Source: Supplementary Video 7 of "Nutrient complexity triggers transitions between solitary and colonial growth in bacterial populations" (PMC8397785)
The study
The authors grow the aquatic bacterium Caulobacter crescentus in microfluidic chambers fed with either the polysaccharide xylan or its constituent sugar xylose, and use single-cell imaging to compare growth and behaviour. Division in this species gives a sessile stalked cell and a flagellated swarmer cell; the frames do not label which cell is which.

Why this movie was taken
It is one of a pair of swimming assays, made to check whether the physical properties of the polymer solution affect cell movement. This one is the xylose chamber (0.05%, labelled "Xylose"); the other is xylan. Single panel, greyscale, apparently phase contrast, with cells dark; no fluorescent marker is shown. Cells are confined to a monolayer in a chamber described as 0.56 µm high, with medium entering by diffusion from a flow channel. The strain is probably wild-type CB15, but the caption does not say. Captured at 7.5 frames per second, 30 frames; the printed clock runs from 0 to 3 s. No scale bar.

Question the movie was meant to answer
Over a few seconds in xylose, which cells, if any, change position, and how far and along what paths?

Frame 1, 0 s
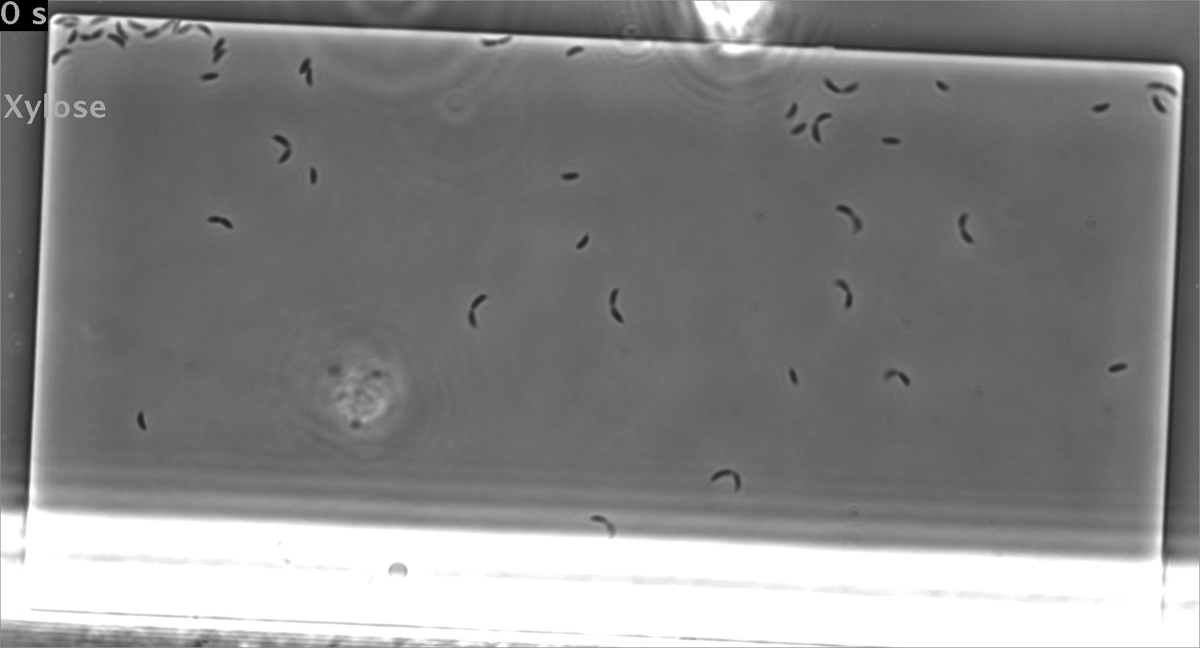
Caulobacter crescentus divides asymmetrically, and this assay asks which of its cells travel within seconds. From other work, the stalked cell usually anchors by an adhesive holdfast, while the swarmer cell carries one rotary polar flagellum whose motor can push or pull it, depending on rotation direction. A swarmer cannot replicate its DNA until it sheds the flagellum and becomes a stalked cell. Here xylose, a small sugar that should barely thicken the medium, diffuses in from the flow channel, so this chamber is the comparison for xylan, whose polymer chains might hinder swimming. The roof is about one cell width high, so paths should be nearly flat and wall drag may slow the cells.

The population is sparse and at mixed cell-cycle stages. Short single crescents lie among longer, bent forms pinched near the middle, probably predivisional cells or just-separated sisters, which suggests recent growth. Most cells are well spaced, but a group crowds one closed corner far from the channel; attachment, local growth or trapping of swimmers could each explain that. Some pairs have one fainter, blurred half, perhaps tilted out of focus or moving during exposure. Flagella and holdfasts are not resolved, but a strongly bent cell near the open side carries a faint, thin tail at one pole, probably a stalk. A short cell is therefore only a candidate swarmer, and one frame cannot show who is swimming.

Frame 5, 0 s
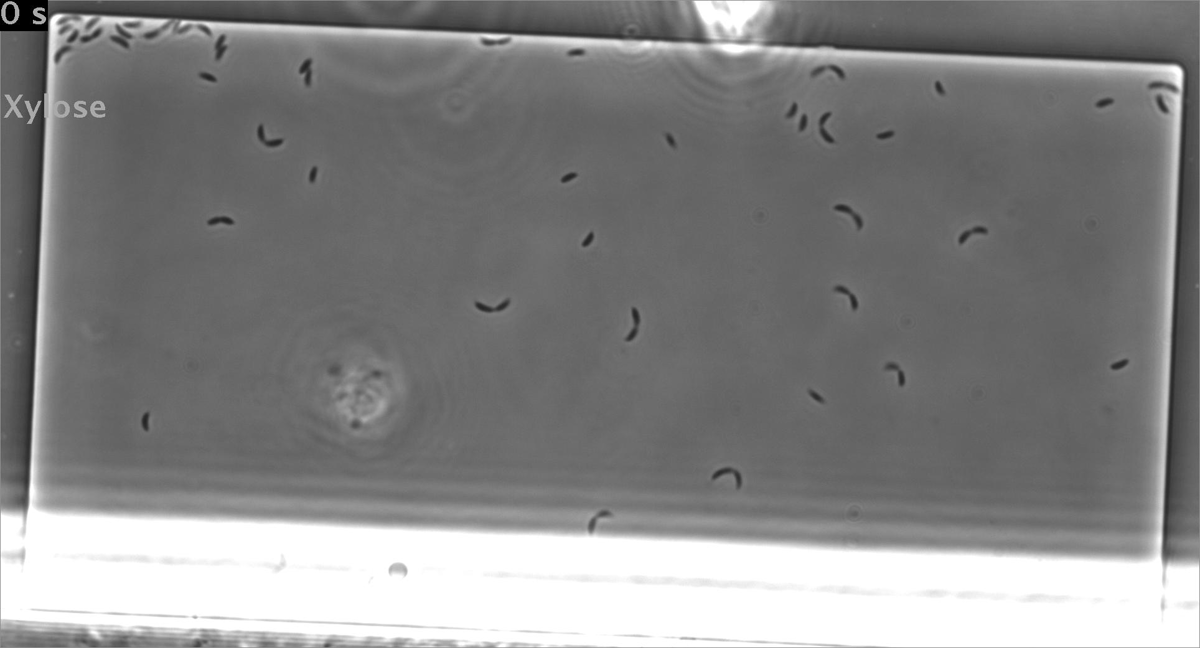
Most long, bent cells spin almost in place, while one short cell swims across open medium. In about half a second, several pinched cells, probably predivisional, turn roughly 90° per frame and complete a full turn; slower ones manage about half. Neighbours turn in opposite senses, though sampling this coarse could alias direction. Opposite rotation argues against shared flow. In Caulobacter the swarmer half can rotate its new flagellum before separation, so off-axis polar thrust on a curved body could produce this spinning; pivoting at a surface contact is also possible.

A short cell, probably a swarmer, emerges near the far wall and curves inward about five body lengths in roughly 0.4 s, much too directed for diffusion. Another loops tightly near a spinning pair, perhaps because of wall drag on a rotating body. Many other short cells merely wobble, and the corner group stays put. Motion during exposure now better explains some blurred halves. Motility therefore is not confined to single short cells.

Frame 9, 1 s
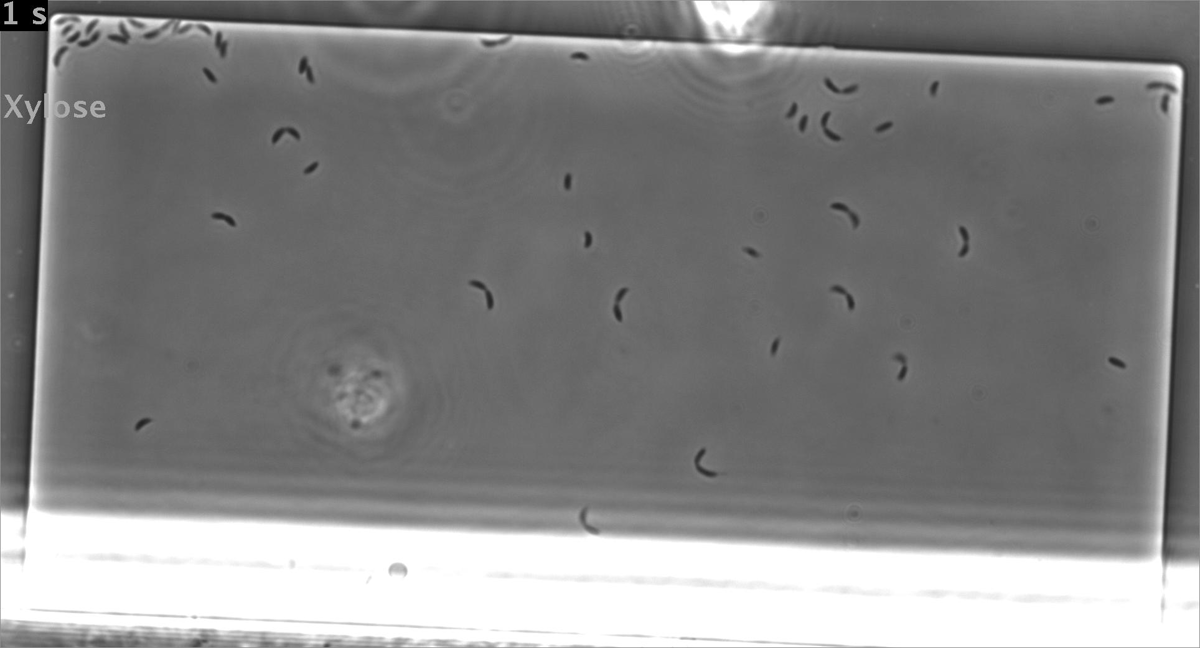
Two short cells, probably swarmers, keep swimming at nearly equal, steady speeds along different paths. One crosses about eight body lengths in half a second, curving gently inward from the far wall; the 5 µm bar that appears briefly puts it near 28 µm/s. The other rounds most of a loop roughly 7 µm wide. Similar thrust but unequal turning could reflect differing wall drag or flagellar rotation direction.

Most pinched cells keep spinning with little net travel. In one, the darker half turns nearly in place while its fainter sister half orbits it once. This fits a pivot within one half, perhaps a surface contact, with the outer half sweeping fastest and blurring, though tilt remains possible. The strongly bent cell near the open side behaves differently: it spins about 90° per frame, then stops turning and begins to move away from the channel, about 2 µm in the last step, with its thin tail, probably a stalk, behind. A change in motor direction could turn spinning into travel.

Several other short cells turn slowly, some in one sense and some in the other. Their steps are small enough for Brownian rotation, though weak thrust or loose tethering could add to it. The corner group stays crowded while some of its members pivot.

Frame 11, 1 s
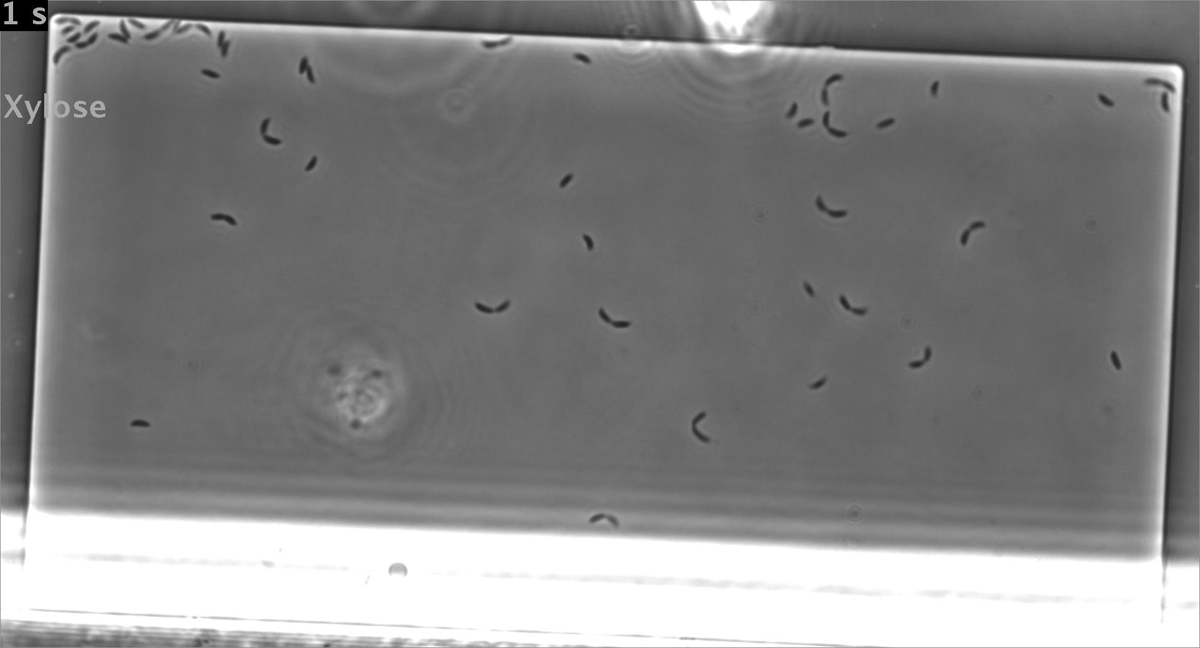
At least one attached, probably predivisional pair now travels instead of spinning. The strongly bent cell near the open side, which had been turning in place, holds almost the same posture and glides about 4 µm away from the channel in roughly 0.27 s, around half the swimmers' speed, with its thin, probably stalked, end trailing. Its neighbours barely drift, so flagellar thrust, perhaps better aligned with this body, explains the run better than shared flow does. If the tail is the stalk, the flagellated end leads, as it would if the motor were pulling.

The two probable swarmers each cover about 7 µm at 25–30 µm/s. One bends gently channelward, while the other turns about 65° without slowing, so its loop continues under steady thrust.

Most bent cells keep spinning, still in opposite senses. One turns about 90°, then roughly 45° back, which could be a motor reversal or undersampled fast rotation. Several short cells rotate in place, and the corner group stays crowded.

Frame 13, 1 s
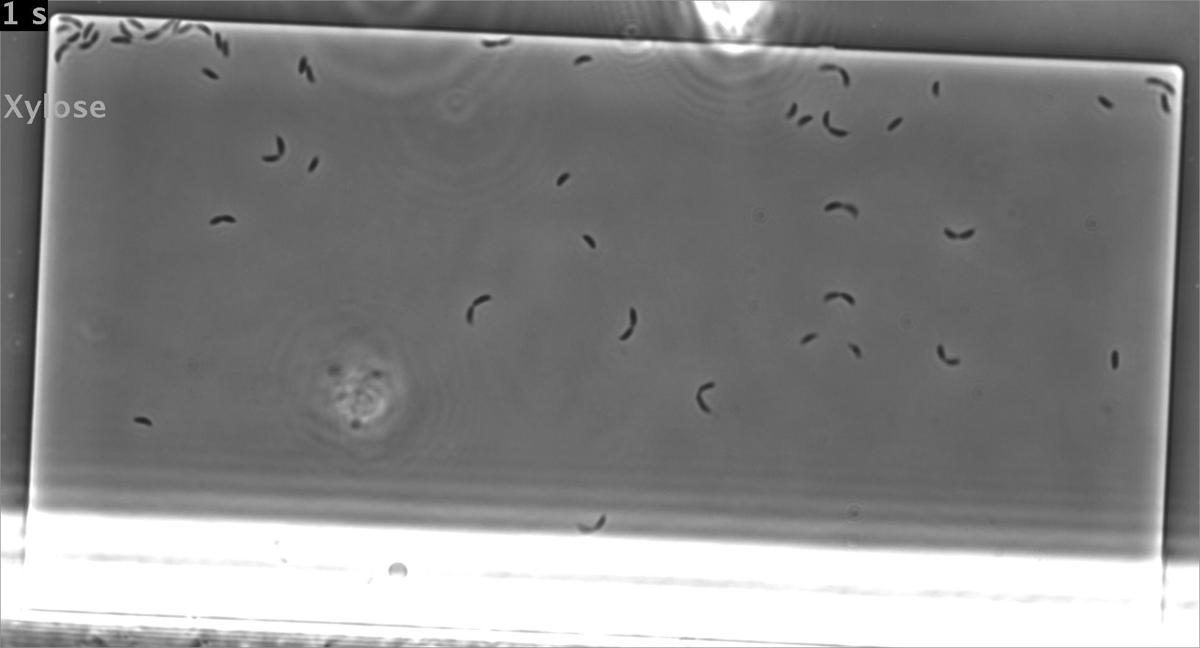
The two probable swarmers cross paths and pass within about 3–3.5 µm of each other, but each keeps its own trajectory. One runs nearly straight toward the channel for about 8 µm at roughly 31 µm/s. It skims a spinning pair with only a slight bend, so any push from that neighbour is too weak to steer it far. The other turns through almost half a circle at somewhat lower speed, on a loop only about 5 µm wide. Such contrasting paths in the same medium point to differences within each cell or in its wall contact, such as motor direction or drag, rather than to the fluid.

The gliding bent pair moves another 3.5 µm away from the channel in nearly unchanged posture, which supports sustained thrust. Most other pairs still rotate, neighbours often in opposite senses. One long bent cell beside a spinner near the far wall stays still apart from small jitter, so a predivisional shape alone does not predict motion; it may be anchored or lack an active flagellum.

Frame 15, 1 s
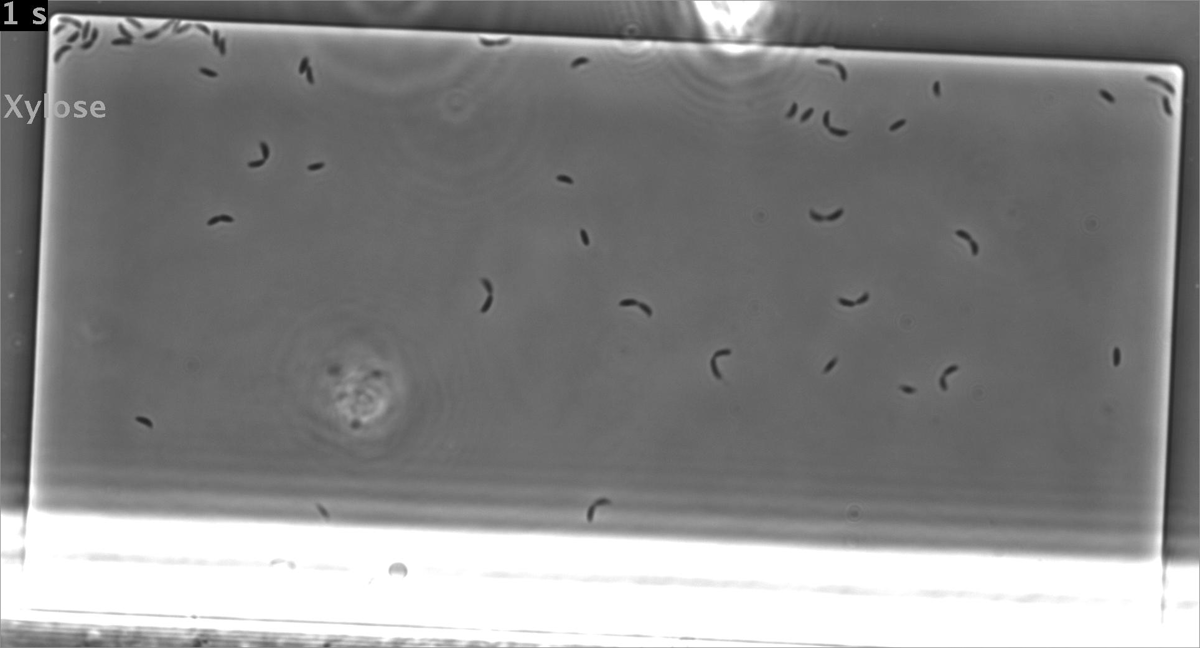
Swimming continues as two run modes: one probable swarmer holds a nearly straight course toward the channel for about 7 µm, while the other turns through roughly 100° at similar or slightly lower speed. The looping cell has kept turning in the same sense over successive intervals, so the bias is persistent, probably set by that cell's motor direction or wall contact.

The paired glider advances another 4 µm or so away from the channel with its posture almost unchanged, at about half the swimmers' speed. Roughly 13 µm of sustained travel suggests steady flagellar thrust; passive drift is unlikely because its neighbours move differently.

Two adjacent pinched cells each make about half a turn in opposite senses, while another pair shifts about 2 µm channelward as it rotates, so it is not rigidly anchored. A bent cell near the far wall swings out and back, perhaps limited by the wall.

One short cell newly appears at the channel edge, possibly a swimmer entering. The corner group stays crowded, though several members have pivoted.

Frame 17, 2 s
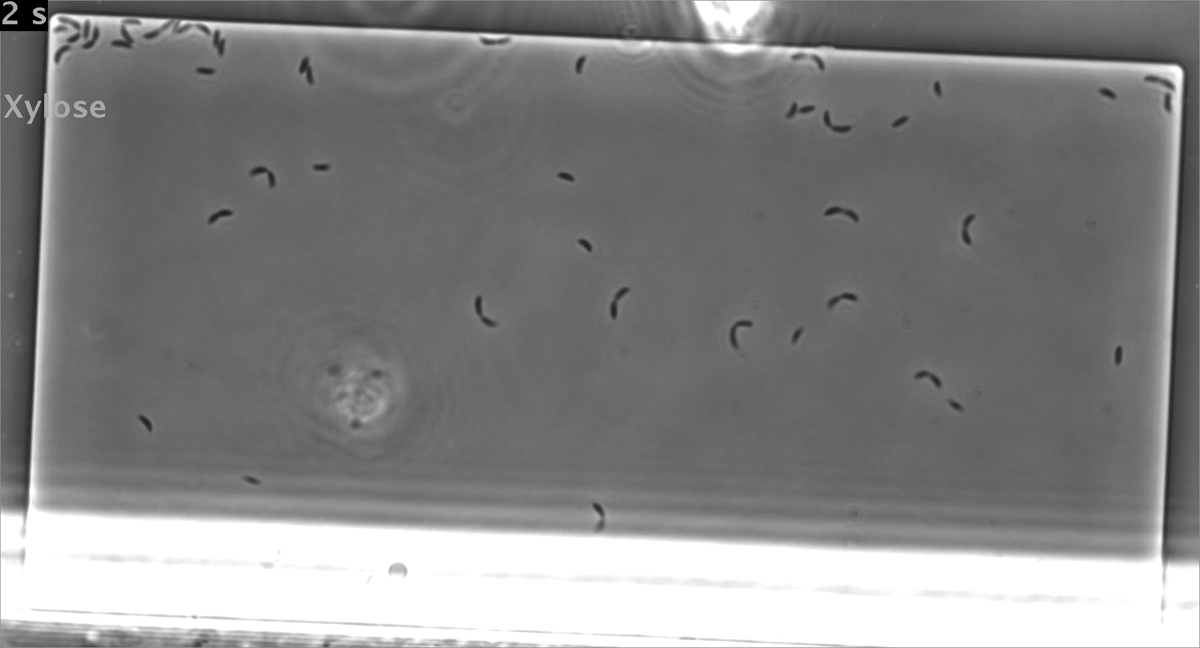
A third short cell is now clearly swimming: the one that appeared at the channel edge runs about 8 µm into the chamber at roughly 30 µm/s, bending until it travels almost parallel to the channel. It is probably a swarmer, and its arrival shows that motile cells can enter this thin space from the open side.

The straight swimmer meets a spinning pair, covers only about 2 µm while reaching it, then emerges past it and regains about 25 µm/s. The encounter therefore seems to slow and slightly deflect it without trapping it, perhaps by steric contact or drag; an earlier pass had no visible effect. The looper still turns sharply, at similar speed.

The paired glider adds another 3–4 µm away from the channel, in the same posture. A bent cell slides nearly 3 µm along the far wall, so the wall limits its path without holding it. Neighbouring pinched cells again make half-turns in opposite senses, and the corner group stays put.

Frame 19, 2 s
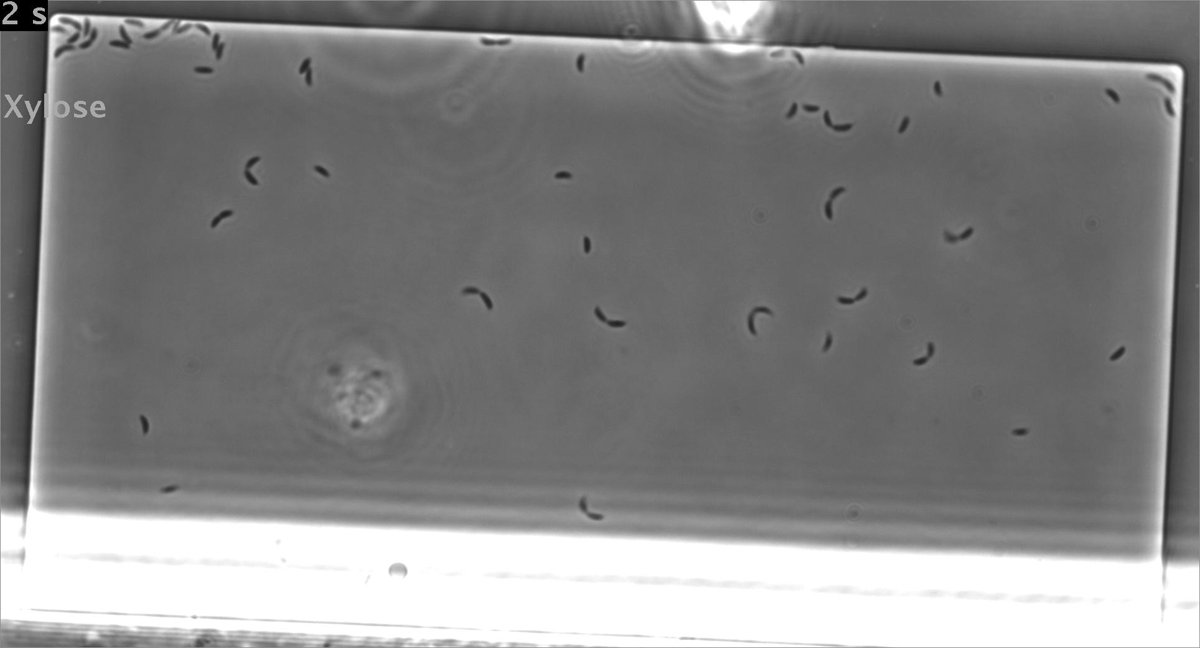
The three probable swarmers keep swimming, and their paths differ mainly in how much each cell turns. The one that passed the spinning pair covers about 7.5 µm more, its course bending toward parallel with the channel, so the encounter left no lasting effect on its propulsion. The late arrival runs about 9 µm along the open side near 33 µm/s, rather than heading deeper. The looper makes two shorter steps whose directions differ by roughly 110°, ending only about 3 µm from where it began, so active swimming here yields little net travel.

The pair that swimmer passed rotates and shifts about 2.5 µm away from the channel. It was already circling before the encounter and goes on after it, so its own thrust is likelier than a push, and rigid anchoring is ruled out.

The paired glider continues in the same posture but adds only about 2.5 µm, slower than before. Against the far wall, another bent cell slides a further 2.4 µm in one fixed posture, so a second pair also travels instead of spinning; the wall probably stops it turning. Other pinched cells turn about 80–180° in opposite senses, several short cells pivot in place, and the corner group stays crowded.

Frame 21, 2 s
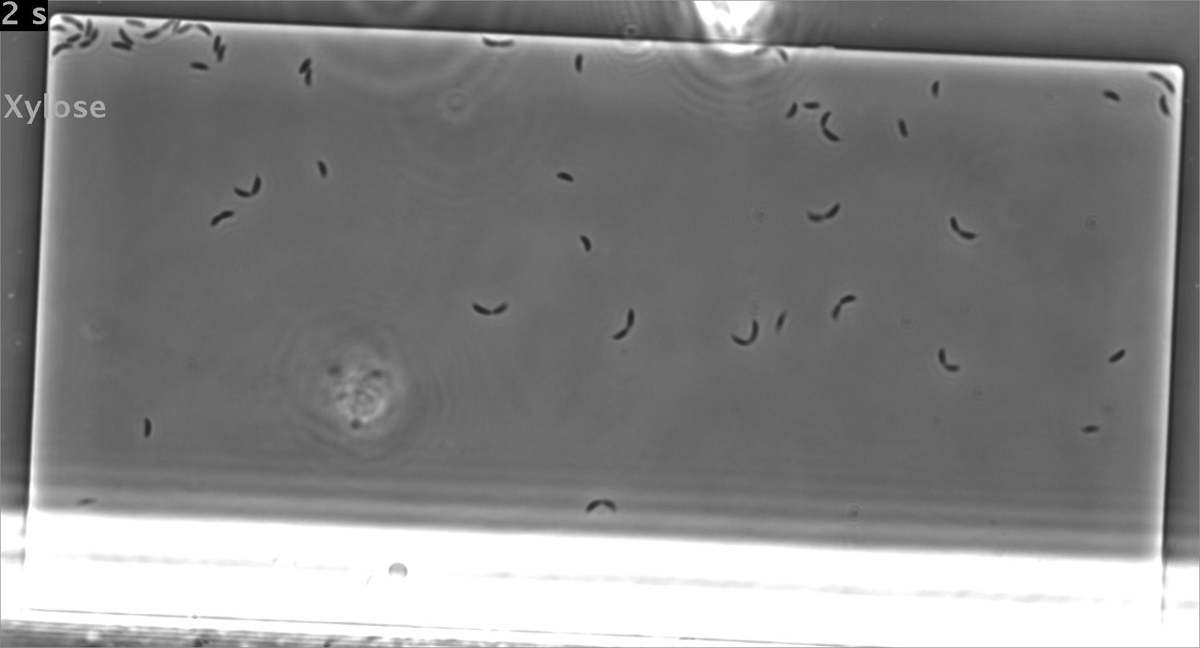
The three probable swarmers keep swimming fast, and turning again decides how far each gets. The two straighter ones run nearly parallel to the channel in opposite directions, covering about 8 and 9 µm (roughly 30–35 µm/s), which argues against a shared current carrying them. The faster drifts toward the open edge, so a cell that reaches this border could also leave by it. The looper makes two steps of nearly 4 µm with a roughly 90° turn between them, ending some 5.5 µm away beside the bent pair that had been gliding; whether contact will slow it is not yet clear.

That pair has stopped gliding and turns about 70–95° per frame again, so one body switches between travel and spinning; a change in motor direction would be a simple cause, though wall contact could also change. One steady spinner also breaks its rhythm: it swings back about 55°, then holds still, which may be a brief motor switch or a snag. The bent cell on the far wall slides only about 1.7 µm further.

Most other pinched cells turn 80–180°, neighbours still in opposite senses. One that had shifted away from the channel now moves about 2.5 µm sideways while rotating, consistent with thrust whose direction changes as its body turns. The corner group stays crowded.

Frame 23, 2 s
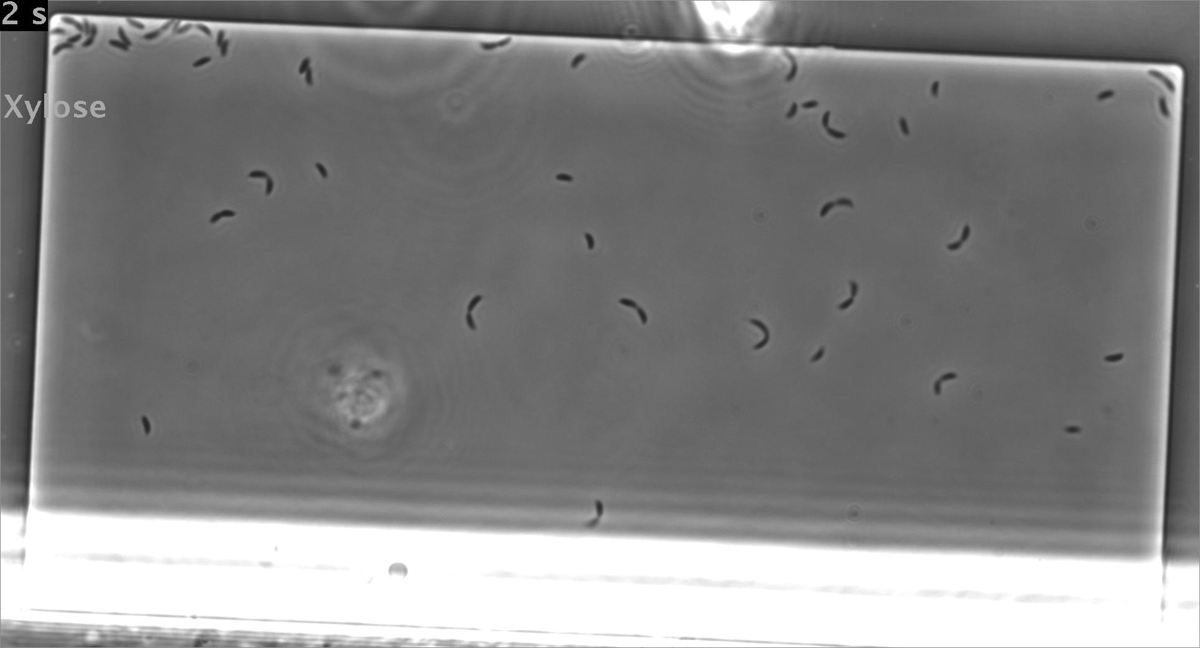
The three probable swarmers now part ways, and one appears to reverse. The swimmer nearing the side wall advances only another 1.5 µm, then is nearly 4 µm back along its track, its body still parallel to the channel and well short of the wall. Caulobacter is known to run forward and backward by switching its flagellar motor, so a switch is likelier here than a collision or a body turn. The late arrival travels about 4 µm along the open edge to the chamber's end, then is no longer visible; it has probably left, though glare there could hide it.

The looper leaves the spinning pair at about 25 µm/s, turning roughly 75° between two 3 µm steps, so proximity to that pair neither trapped nor clearly slowed it.

Pinched cells keep rotating. One shifts about 2.5 µm channelward as it turns, while others move about 1–2 µm in different directions, again favouring their own thrust over flow. The corner group stays put.

